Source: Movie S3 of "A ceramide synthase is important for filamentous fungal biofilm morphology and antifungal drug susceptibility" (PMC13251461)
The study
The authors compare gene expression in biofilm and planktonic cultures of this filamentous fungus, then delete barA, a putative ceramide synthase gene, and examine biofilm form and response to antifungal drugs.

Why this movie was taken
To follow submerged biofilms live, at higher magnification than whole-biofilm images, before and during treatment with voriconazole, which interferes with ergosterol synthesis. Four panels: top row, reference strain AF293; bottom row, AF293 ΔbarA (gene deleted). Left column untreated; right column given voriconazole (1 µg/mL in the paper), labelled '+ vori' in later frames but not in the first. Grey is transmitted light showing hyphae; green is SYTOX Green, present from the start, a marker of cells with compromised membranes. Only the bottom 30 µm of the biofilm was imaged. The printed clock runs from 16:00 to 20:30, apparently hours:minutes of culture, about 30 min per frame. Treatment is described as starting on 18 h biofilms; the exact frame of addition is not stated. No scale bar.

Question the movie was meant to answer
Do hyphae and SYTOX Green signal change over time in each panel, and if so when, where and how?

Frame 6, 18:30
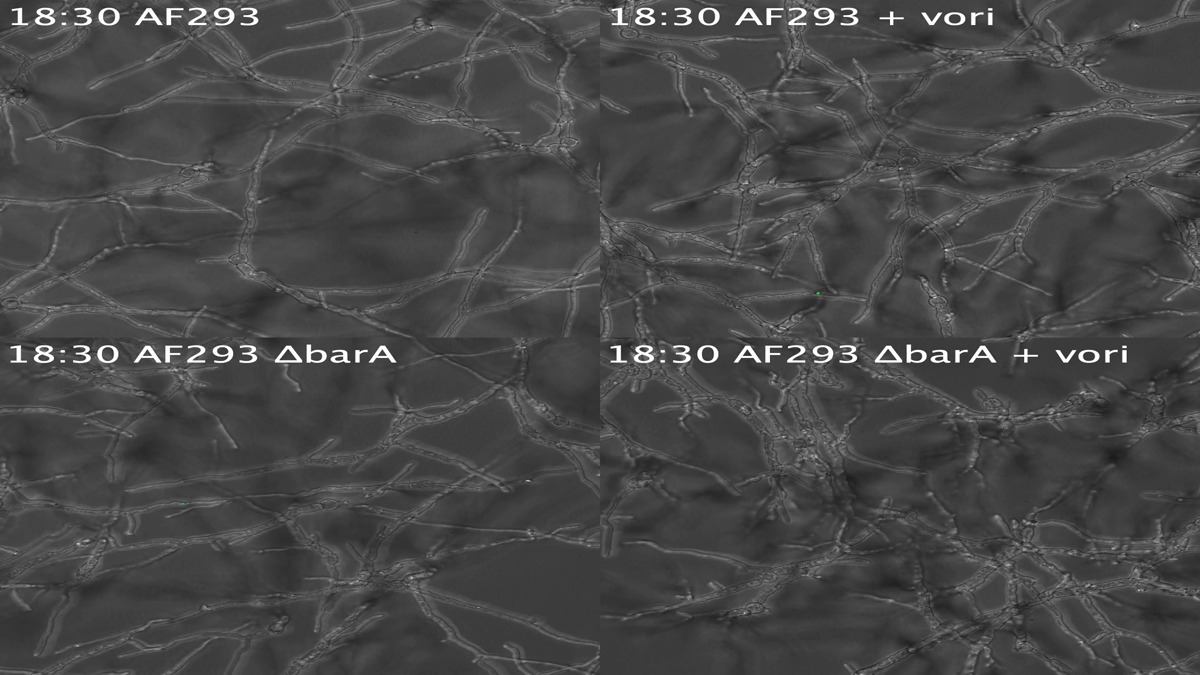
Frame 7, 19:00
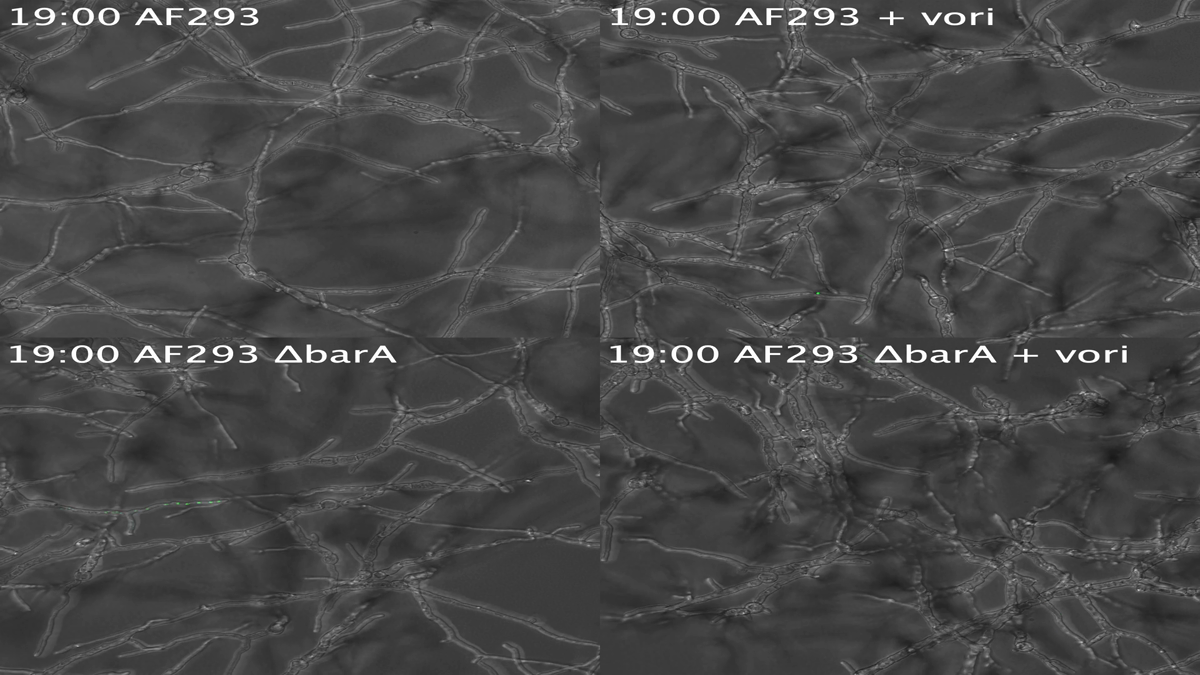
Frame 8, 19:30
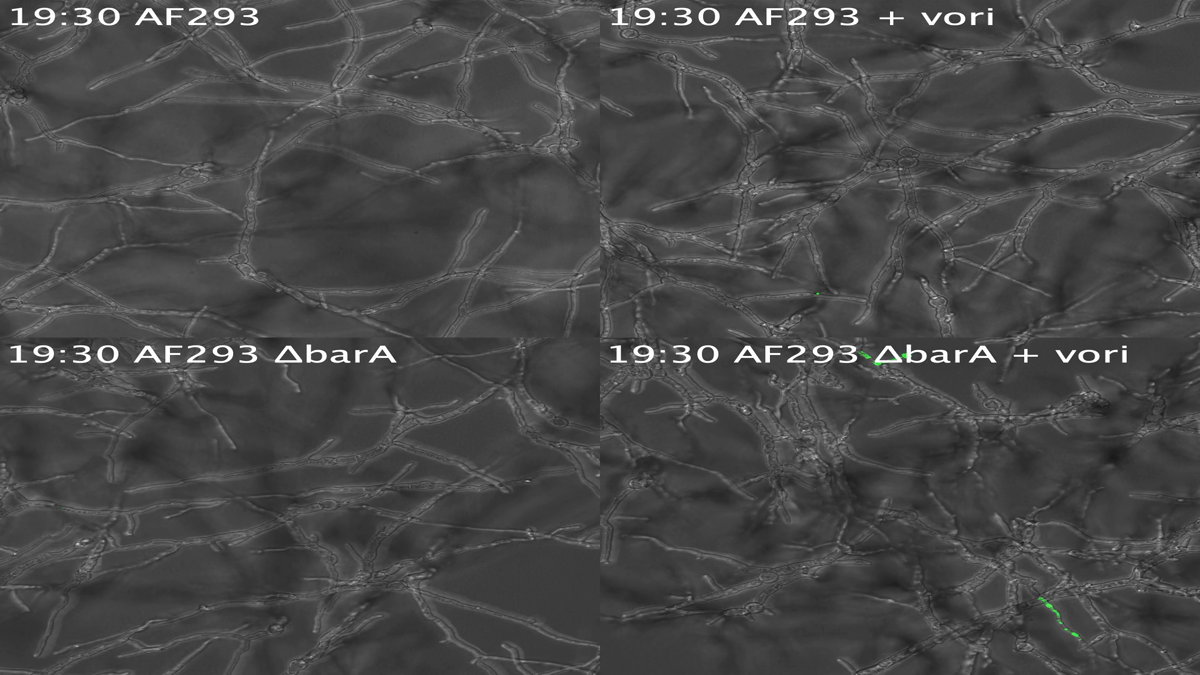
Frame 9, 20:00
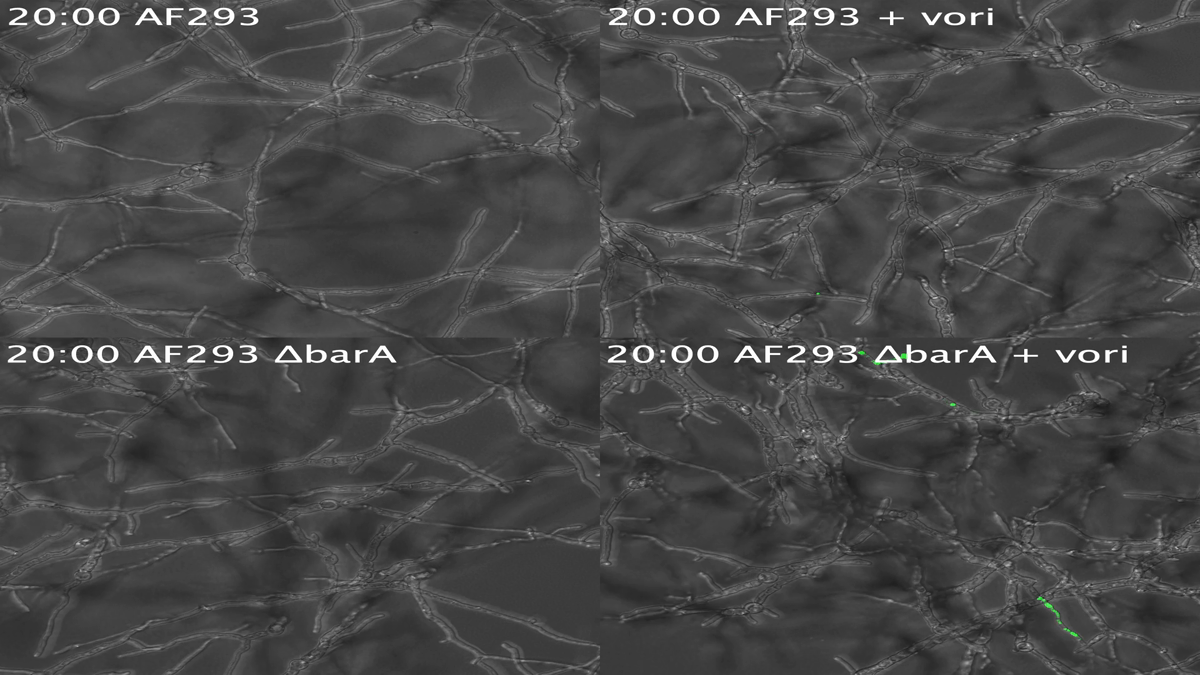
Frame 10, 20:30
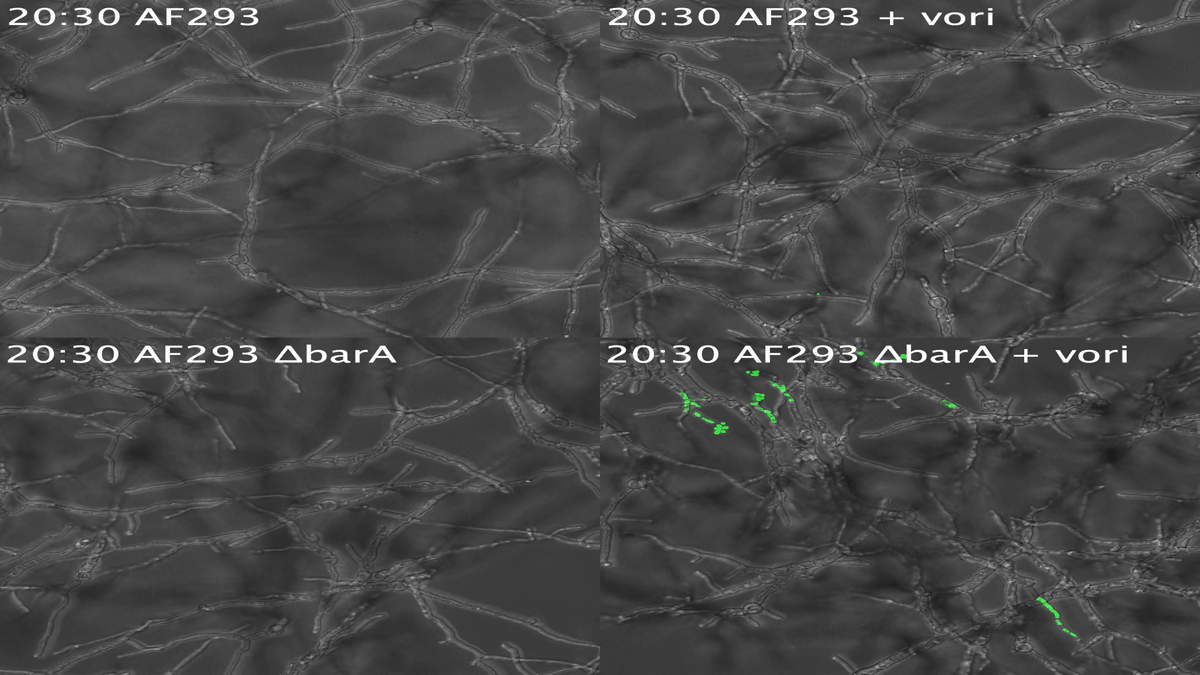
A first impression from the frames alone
Rounded SYTOX bodies at or just beyond branch tips, as if growing apices burst. Seen: branches dark at 20:00 carry strong SYTOX at 20:30, as rows of bodies and rounded clusters at or just outside former tips; one belongs to a side arm that was lengthening up to 20:00. Known: azole-treated A. fumigatus can die by sudden expulsion of cytoplasm (PMC6078979), and loss of Bar1 ceramide synthase disturbs the sterol-rich tip domain in Fusarium graminearum (PMC3084840). Inference: a new apex short of normal sterols and lacking BarA-made ceramides is the weak point, and turgor expels nuclei there. The rupture itself was not caught, and the clusters could be stained tips lying in another focal plane.

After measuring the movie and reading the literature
Drug-treated mutant mould spills contents, sometimes at tips
In a mould lacking one lipid-making enzyme and treated with voriconazole, three of three new clusters of DNA-stained material in one movie lay at young branch tips, but in a second strain only four of ten did, so tips are a recurrent outlet and not a proven preferred one.

The first reader proposed that growing tips burst in the ceramide-synthase mutant under voriconazole. The clusters are real; tips as the favoured weak point are not established. A test in the second strain did not support it, and the rupture itself falls between frames.

In AF293 ΔbarA + voriconazole, three rounded SYTOX clusters appear between 20:00 and 20:30 on branches with no earlier stain. All three lie within 16 corrected pixels of a marked tip, where 12.7% of hyphal pixels lie, but the region was chosen after seeing them. One case is strong: an in-focus side arm lengthened from 17:30 to 20:00, then a cluster about twice the width of its stained cord began at its former tip and reached 20 pixels past it, some six times the growth of the previous half hour. The other two branches tilt out of focus.

Movie S4, a second strain, shows far more death: green area rises from 183 to 5221 pixels between 18:30 and 20:30. Four sites show a young branch, bud or tip followed by a cluster at or beyond it. In a tested part of that panel, however, only 4 of 10 release clusters lie near one of 32 marked tips, against about 2 expected from hyphal area, with a binomial chance near 0.14. One spills beside a subapical hypha without a visible bud, and others have no source in the transmitted-light plane. Hidden tips could raise the count; the doubtful (800,413) case could lower it.

No such branch-tip cluster was seen in the control panels. Their few signals are a stained linear hypha, a passing row of specks inside a hypha, a constant speck and one body in the medium for a single frame. Faint specks preceded full staining at several subapical or conidial sites, which goes against staining always starting at a tip.

The paper already attributes this SYTOX signal to lysis with cytoplasm released, and Fig. 6F shows these last frames. Fig. S8 shows weaker tip filipin in untreated mutant germlings, which fits a sterol-poor apex but was not linked to the rupture site. Expulsive azole death is known in wild type and tip lysis under glucan-synthase inhibitors. What is left is modest: some releases in these two ΔbarA biofilms lie at young tips.

Turgor, nuclear identity of the bodies and the sterol-ceramide cause are untested. Minute-scale three-dimensional imaging with a wall stain, counting breaches against all tips, would decide it.

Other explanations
(1) Lysis anywhere, tips being one outlet: about 65%, now the leading reading for the population. For: 6 of 10 S4 clusters lie >16 px from any marked tip (19, 43, 46, 73, 73, 78 px); (650,550) spills beside a subapical hypha with no bud seen on that side; whole conidia stain. Against: some of the six may come from tips outside the transmitted-light plane, which the tip count misses; 3 of 3 in the main movie are at tips.
(2) Stained intact tips in another plane: about 10% for the best arm (in focus, cluster twice the arm's width), about 35% for the upper and middle clusters.
(3) Subapical staining first: not seen at the 3 main-movie sites (0 beforehand), but weak specks precede full staining by 30-60 min at S4 (652,549) 16 and 12, (932,381) 16 and 18, (968,493) 5 and 16, (1008,386) 5 and 15, (708,369) 3 and 22, and main-movie (1051,608) 3 and 11; 0.3% or fewer unstained windows exceed 5. Specks also came and went in one untreated ΔbarA hypha, so they need not mean death.
(4) Artefact of drift, splice or saturation: about 2%. The displayed green is hard-edged, so low signal may be clipped.
(5) Azole-induced wall patches breaching the membrane (PMC6078979): compatible, untestable without wall stain.

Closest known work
Nearest: PMC6078979 (opened, passages): voriconazole kills wild-type A. fumigatus, one manifestation being sudden expulsive release of cytoplasm. Same species, drug and expulsion. Differs: wild type, germlings rather than biofilm, patches at spots along hyphae; no tip site in the passages read. Left as new: only that some releases in ΔbarA biofilms lie at young branch tips.
PMC13251461 (source, opened): reports the lysis and release in these movies, not the site.
PMC13321839 (opened, passages): apical tip lysis of A. fumigatus by glucan-synthase inhibitors; different drug class and gene. PMC11069582 (abstract only): the same for echinocandins.
PMC3084840 (opened, passages): Bar1 loss in Fusarium removes the sterol-rich tip domain, and cites this for A. nidulans barA; no azole or lysis found.
PMC7345704 (opened, passages): contrasts caspofungin tip lysis with olorofim lysis anywhere.
PMC11282106 (opened, passages): eburicol drives azole patches; no tip lysis found.

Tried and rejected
Tip preference tested in S4: not supported (4 of 10, about 2 expected). Apex-only model rejected (6 of 10 away from marked tips). Growth of an intact tip into the cluster rejected for the best arm (20 px needed, 3.4 px grown before). Drift, duplicates, saturation rejected. Gradual staining before release: none at 3 main-movie cluster sites, weak specks at some other sites. Counting nuclei by peaks dropped: the green is too blocky. Control signals inspected: none is a cluster at a branch tip.

